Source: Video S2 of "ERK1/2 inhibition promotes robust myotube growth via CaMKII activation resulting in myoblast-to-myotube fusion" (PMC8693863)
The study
The authors culture primary myoblasts (muscle precursor cells) from mouse leg muscle, treat them with the ERK1/2 inhibitor SCH772984 (ERKi, 1 µM), and study how they differentiate and fuse into multinucleated myotubes.

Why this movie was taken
To follow individual cells live after ERKi (the text implies this treatment; the movie's own caption does not name it). Cells were transduced with retroviruses for farnesylated GFP, which marks membranes (white), and DsRed, which marks cytoplasm (purple/magenta); not every cell shows both. The markers are meant to reveal any mixing of membrane or cytoplasm between cells. Spinning-disc confocal, 60× objective; one panel made of two stitched fields. The yellow box marks the region the authors want followed. The membrane channel was smoothed. Scale bar 10 µm. The printed clock (hh:mm) runs from 00:00 to 14:55; the caption gives 2 min between frames, but the clock and 180 frames suggest about 5 min. Clock zero is probably about 8 h after ERKi, but this is not stated for this movie.

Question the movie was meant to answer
How do the labelled cells in the box and their neighbours behave and interact over time, and do their markers mix?

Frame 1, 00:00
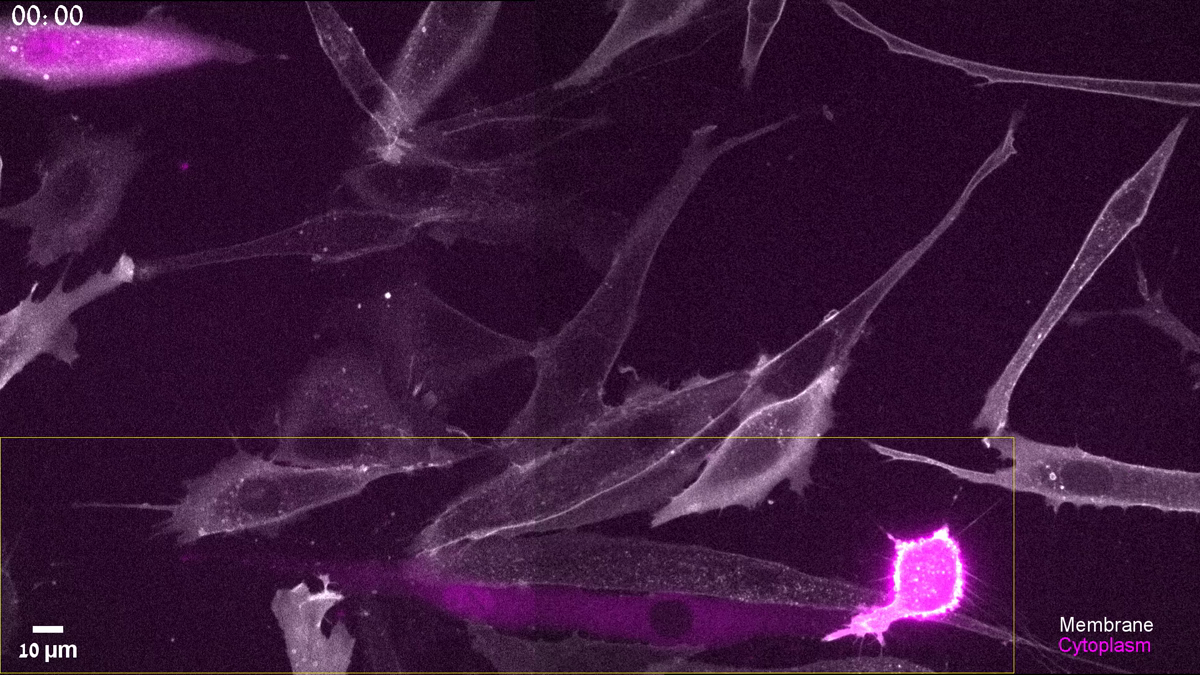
These are primary mouse myoblasts, muscle precursors that normally stop dividing, differentiate into elongated myocytes, and join into multinucleated myotubes. ERK1/2 signalling helps keep myoblasts proliferating, so inhibiting it should push them toward differentiation. Fusion requires cells to adhere, bring their membranes into close apposition, merge the lipid bilayers and then open and widen a pore; in other work, the muscle proteins Myomaker and Myomixer drive the membrane steps. Farnesyl-GFP spreading into an unlabelled membrane would suggest membrane continuity, while DsRed entering a DsRed-negative cell would show that a pore joins the cytoplasms.

Most cells here are separate but touching, spindle-shaped or bipolar, with long processes on their neighbours, consistent with migrating or early differentiating myoblasts. The exception lies in the box. A long, dim DsRed cell holds two nucleus-sized bodies in one cytoplasm: a clear, DsRed-poor nucleus and, near its other end, a DsRed-rich one with nucleolus-like dark spots. It is therefore probably already binucleate, perhaps from a fusion before the movie, although two overlapping cells are not excluded. It lies along a GFP-labelled, DsRed-negative cell, and their contents remain distinct. At one end, a compact cell strong in both markers bristles with fine filopodia or retraction fibres and extends a broad foot onto or beside them. Its strong label makes it a good potential donor, but overlap alone does not show fusion, and its compact shape could also reflect retraction or rounding.

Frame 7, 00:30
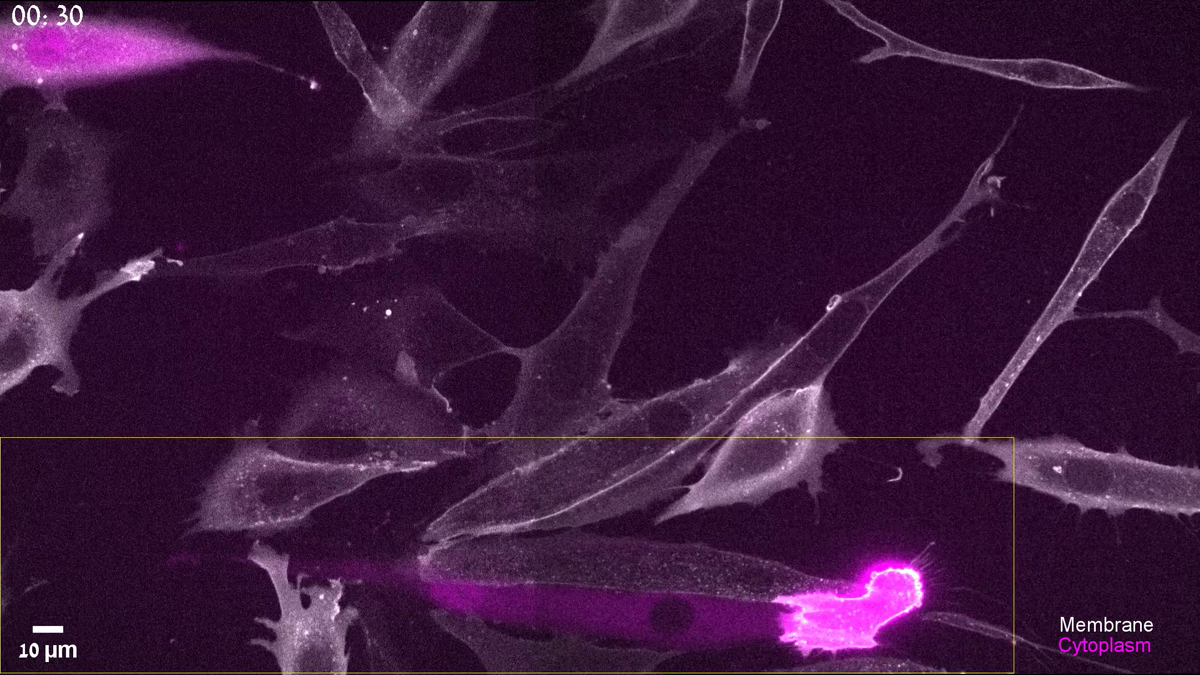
The strongly labelled cell is crawling onto its neighbours, and nothing yet shows that it has fused with them. Its narrow foot has spread into a broad, ragged lamella over or under the end of the dim DsRed cell, advancing roughly 15 µm in 30 min. The compact body is drawn after it at a similar pace, leaving thin fibres on the far side. Branched actin probably pushes the front while myosin contraction pulls in the rear, so the compact shape now looks like a migrating cell's body rather than rounding, and the rear spikes are probably mostly retraction fibres.

The markers stay separate: the dim cell has not brightened beyond the sharp lamella edge, and the GFP-labelled cell alongside remains DsRed-negative. An open pore should let soluble DsRed spread through the recipient, so this is contact without detectable mixing.

Nearby, another cell withdraws a long process and leaves a hooked membrane remnant behind, showing that protrusions here are still exploratory and reversible.

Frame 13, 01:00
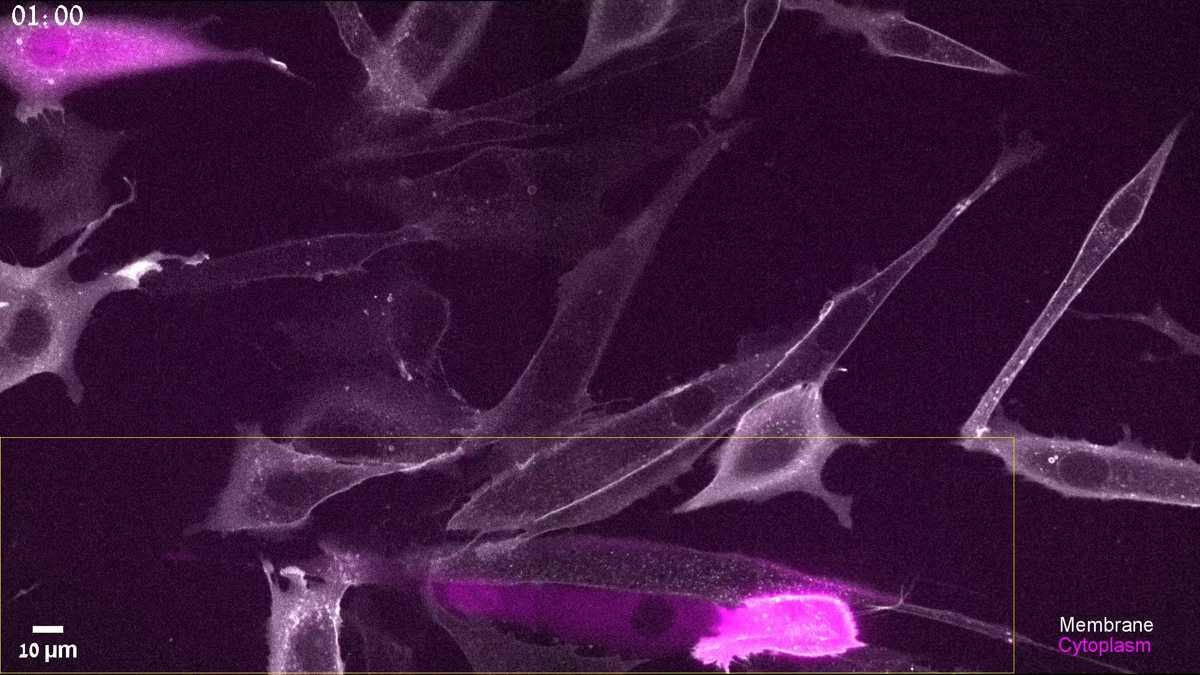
The strongly labelled cell has finished drawing its rear forward and now lies flattened along the dim DsRed cell, close to its clear nucleus. Its ragged front advances steadily, about 25–30 µm in 30 min. The bulbous rear shrinks to a bright knob by 00:50, then releases from its fibres and rounds off. That sequence fits adhesion release and myosin-driven rear contraction, so this is still migration along a neighbour. DsRed still stops at a sharp boundary in the dim cell, arguing against an open pore.

The dim cell's other end is where something new begins. Its thin DsRed-positive process meets a GFP-rich cell there, which was DsRed-negative until 00:55 and at 01:00 carries a first faint trace of DsRed. This may be the start of cytoplasmic mixing, but one frame cannot separate it from overlap.

A faint DsRed band now follows the far margin of the GFP-labelled cell lying alongside and tapers past its end. Because it traces the margin rather than filling the cell, it is more likely a thin process lying over or under it, perhaps uncovered by the departing cell. Nearby, a polygonal cell's protrusion reaches the hooked fragment, which then disappears, probably reeled in.

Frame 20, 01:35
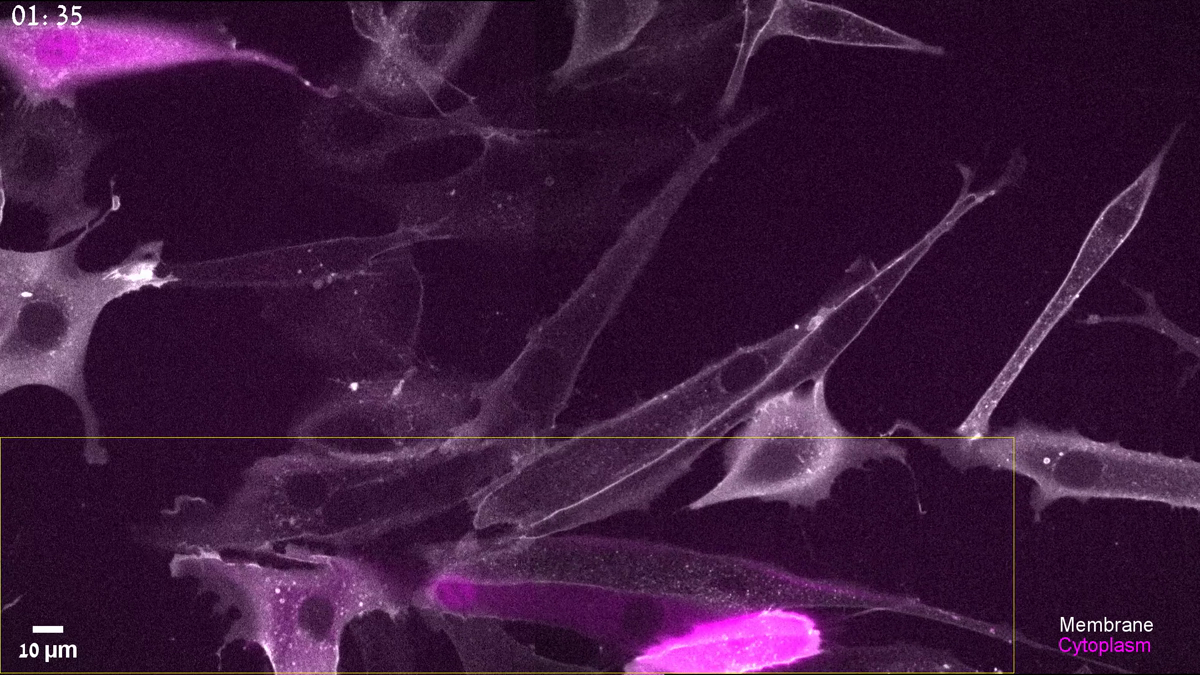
The dim DsRed cell and the GFP-rich cell at its far end have fused. DsRed fills the GFP-rich cell around its clear nucleus, climbing steadily from 01:00 and levelling off by about 01:25. Over the same minutes the dim cell's cytoplasm loses about a third of its DsRed and then holds steady, so the two end at similar levels. Matched loss and gain ending in a plateau is what soluble DsRed equilibrating through a pore should do; newly made DsRed, or a thicker cell, would not drain the neighbour. The roughly 25 min it takes fits flow through the narrow bridge between them. The pore itself is not resolved.

Membrane mixing starts too. GFP begins to creep into the formerly GFP-poor dim cell, strongest near the bridge and weaker with distance, as expected if farnesyl-GFP diffuses along a continuous membrane. The rounded DsRed-rich body near the bridge stays bright while the cytoplasm around it fades, so it behaves as a nucleus that retains its DsRed.

The strongly labelled cell remains separate: it slides about 20 µm further past the dim cell's clear nucleus and elongates without raising its neighbour's DsRed. Intimate contact alone is evidently not sufficient.

Above, the polygonal cell and its neighbour extend lamellae that nearly meet.

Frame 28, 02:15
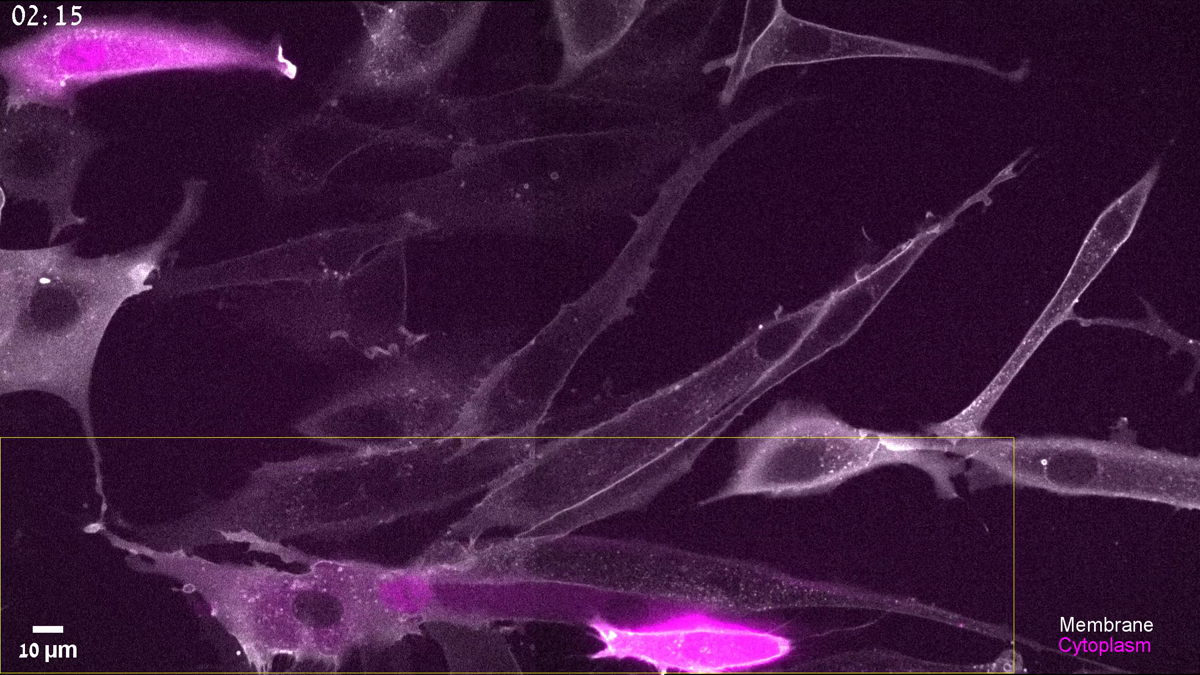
The fused pair is equalizing its membranes more slowly than its cytoplasm. DsRed in the GFP-rich half and in the dim half stays nearly level, with no further exchange to make. GFP, however, keeps advancing along the formerly dim half, brightest near the join and fading with distance. A soluble protein can cross as soon as a pore opens, whereas farnesyl-GFP must diffuse along the membrane through the same narrow connection, so the lag is expected. The DsRed-rich nucleus moves about 15 µm toward the GFP-rich cell's clear nucleus along with the bridge, so the cell's contents are being drawn together.

The strongly labelled cell is still crawling as a separate cell, more slowly now (about 10–13 µm in 40 min), and does not brighten its neighbours.

The polygonal cell loses its fibres to the long pair and meets the neighbour beside it by about 02:05. GFP sharpens along their jagged junction, probably where membranes overlap or ruffle. Elsewhere, a long process reaches the GFP-rich cell's far tip. These are new contacts, but because both partners carry GFP, fusion cannot be judged from membrane mixing.

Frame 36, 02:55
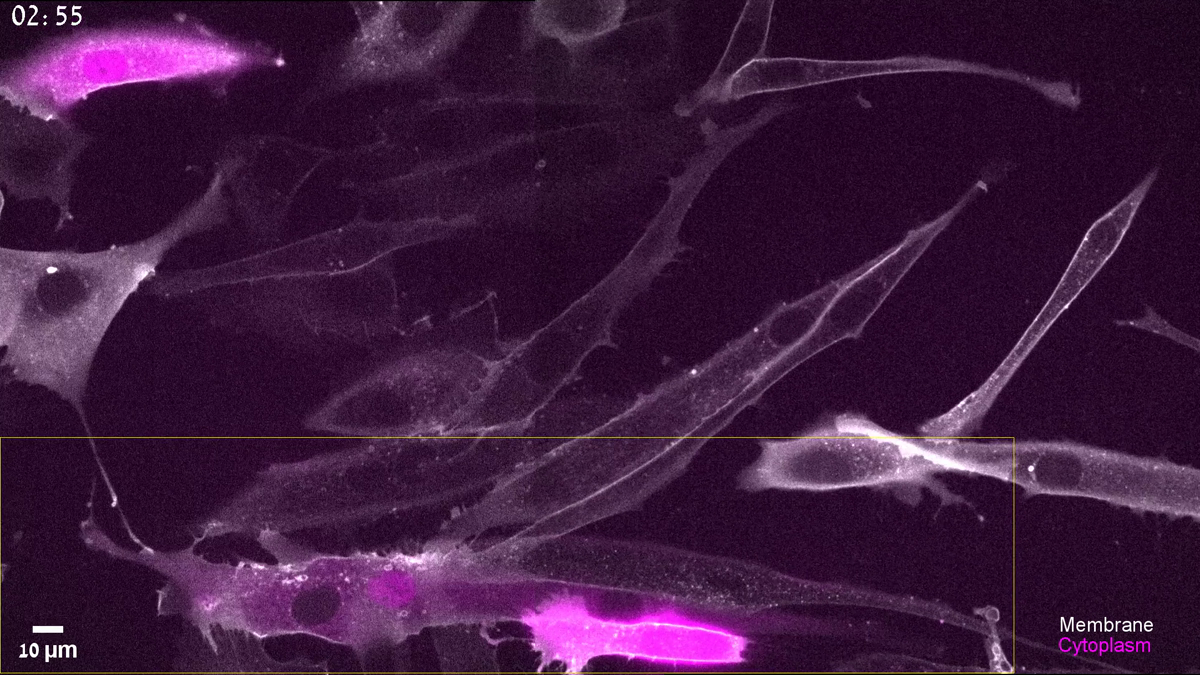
The fused pair is remodelling into one cell. DsRed runs with little visible step from the GFP-rich half into the former dim cell, and GFP continues to rise along the latter's membrane. The DsRed-rich nucleus shifts only about 5 µm, but now sits within the GFP-rich cell's outline as a smooth disc near its DsRed-poor nucleus. With the former dim cell's own clear nucleus farther along, the pair holds three nuclei. GFP-bright ruffles gather along its upper margin, probably from active protrusion.

The strongly labelled cell speeds up again, its broad lamella advancing about 20 µm toward this pair. Its DsRed stays confined, so it remains unfused.

The polygonal cell and its neighbour convert their jagged junction into a long GFP-bright overlap as its tail retracts, suggesting sliding and alignment. A slender cell nearby loses its side contact.

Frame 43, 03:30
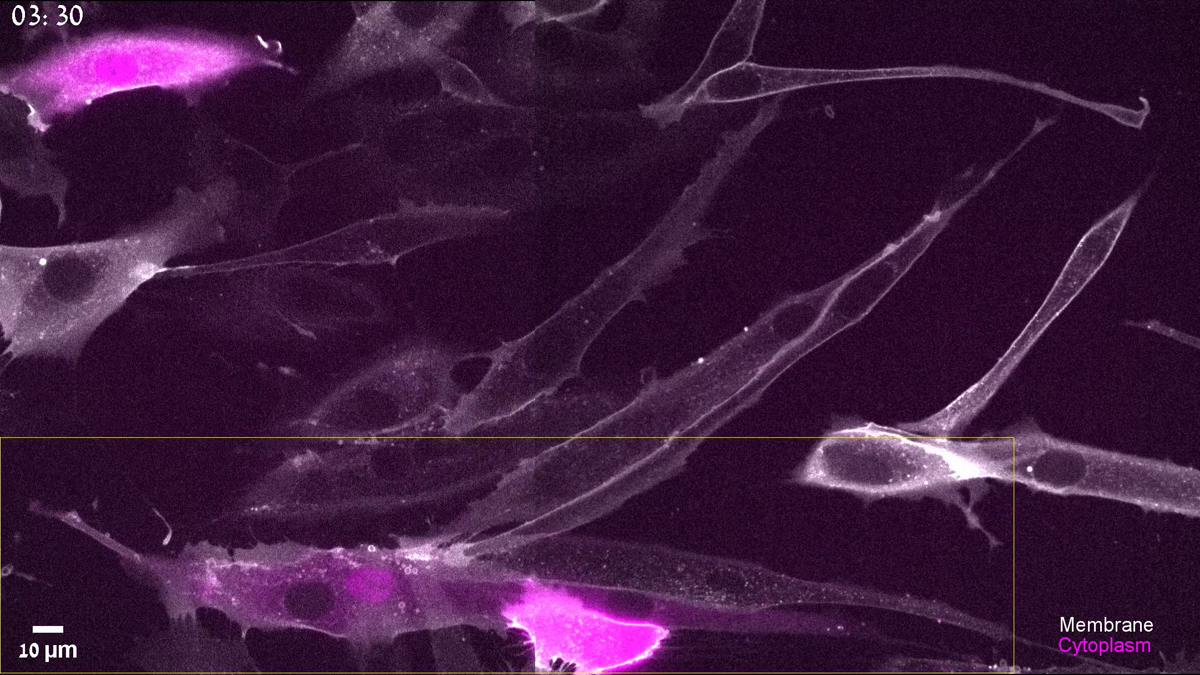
The strongly labelled cell has stalled at its front while its rear catches up. Its leading edge gains only about 5–10 µm along the fused pair as the rear withdraws about 25 µm, leaving it shorter and broader. This fits myosin-driven retraction, with the front perhaps held by adhesion or crowding. Its DsRed still ends sharply, so it stays unfused against the pair.

In the fused pair, the DsRed-rich nucleus moves 5–10 µm toward the GFP-rich half's clear nucleus, closing their gap slightly. Microtubule motors position nuclei in other muscle cells [PMC4270490], but cell-body movement could explain this too. The pair also extends its far tip about 20 µm, while the process that had reached it thins and breaks, leaving a GFP-labelled remnant.

The polygonal cell pulls in its free end about 20 µm, and its long overlap condenses into a compact GFP-bright junction. This suggests tighter, more folded contact; the visible boundary gives no evidence of fusion.

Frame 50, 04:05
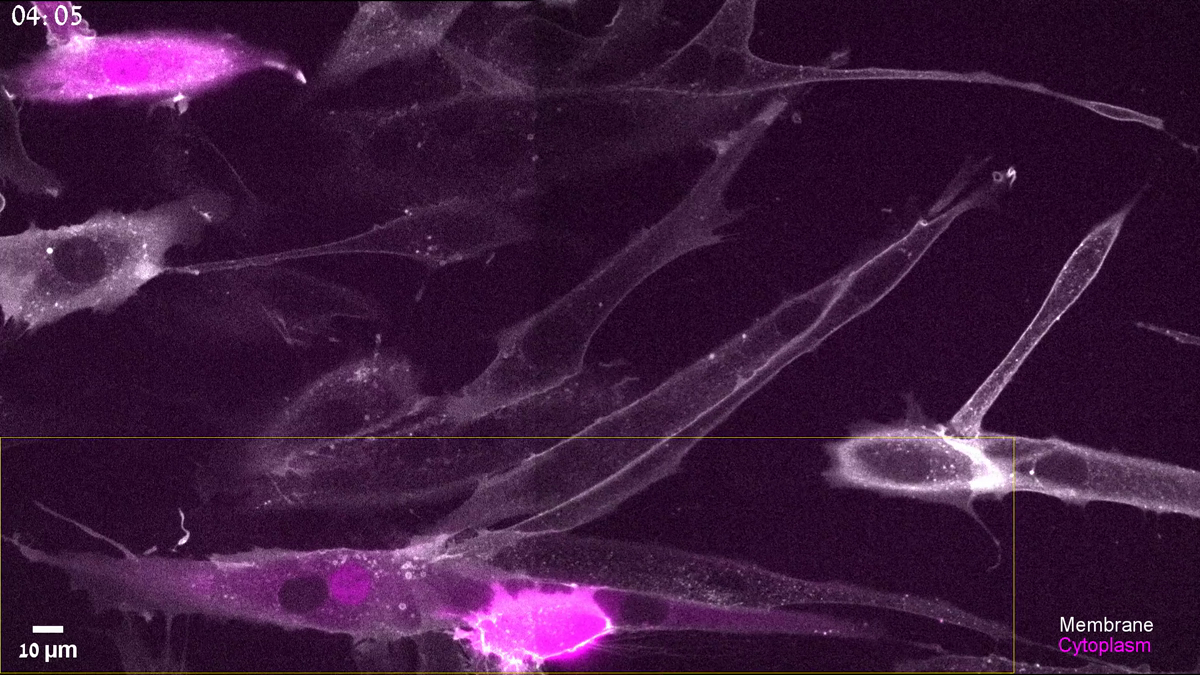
The strongly labelled cell is migrating again, its front and rear now advancing together about 15–18 µm along the fused pair. This matched movement suggests that last interval's rear retraction released the stall. Its ragged front pushes over or under the pair, yet DsRed still stops abruptly at its edge, so there is no sign of an open pore.

In the pair, the DsRed-rich nucleus moves another 5–8 µm and now almost touches the GFP-rich half's clear nucleus. Continued approach favours nuclear gathering in shared cytoplasm, though not decisively. The arm's own DsRed-poor nucleus reappears just behind the crawling cell, so the pair still shows three nuclei, one DsRed-rich and two clear. Its far end spreads about 40 µm into a tapered protrusion, leaving the old process as a thin fibre and making the pair more spindle-shaped.

The polygonal cell draws in its free end another 10 µm, while the slender neighbour narrows its attachment into a compact foot there. Both stay distinctly bounded.

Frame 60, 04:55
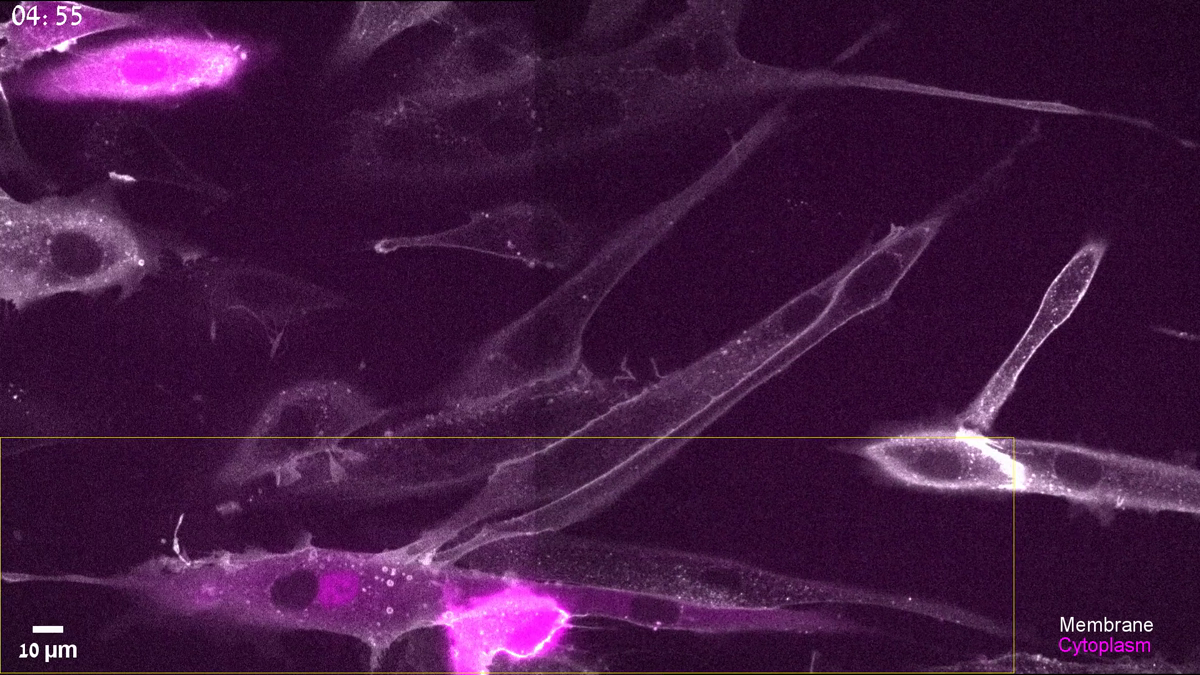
The strongly labelled cell is pulling in its rear again, by about 13 µm, while its front gains little and its body shifts toward the fused pair's lower margin. This uncovers more of the pair's DsRed-positive arm, including its clear nucleus. The arm looks slightly stronger in DsRed, but part of that is a haze rising across the whole field, and the rest fits thicker cytoplasm coming into view. The pair's other half does not brighten, and the border with the far brighter crawling cell is still sharp. Because the pair shares its cytoplasm, DsRed leaking in from this cell should raise both halves, so no pore is evident.

The DsRed-rich nucleus and the neighbouring clear nucleus now touch and drift together, so their approach has ended. The pair's far end collapses from a broad taper into a thin process.

Contraction is widespread. A slender cell releases its process from the rounded neighbour by about 04:45 and recoils some 70 µm, ending in a bulb, which implies stored tension. The long aligned cells withdraw their far tips about 25 µm together. The polygonal cell keeps its GFP-bright junction, so that adhesion persists.

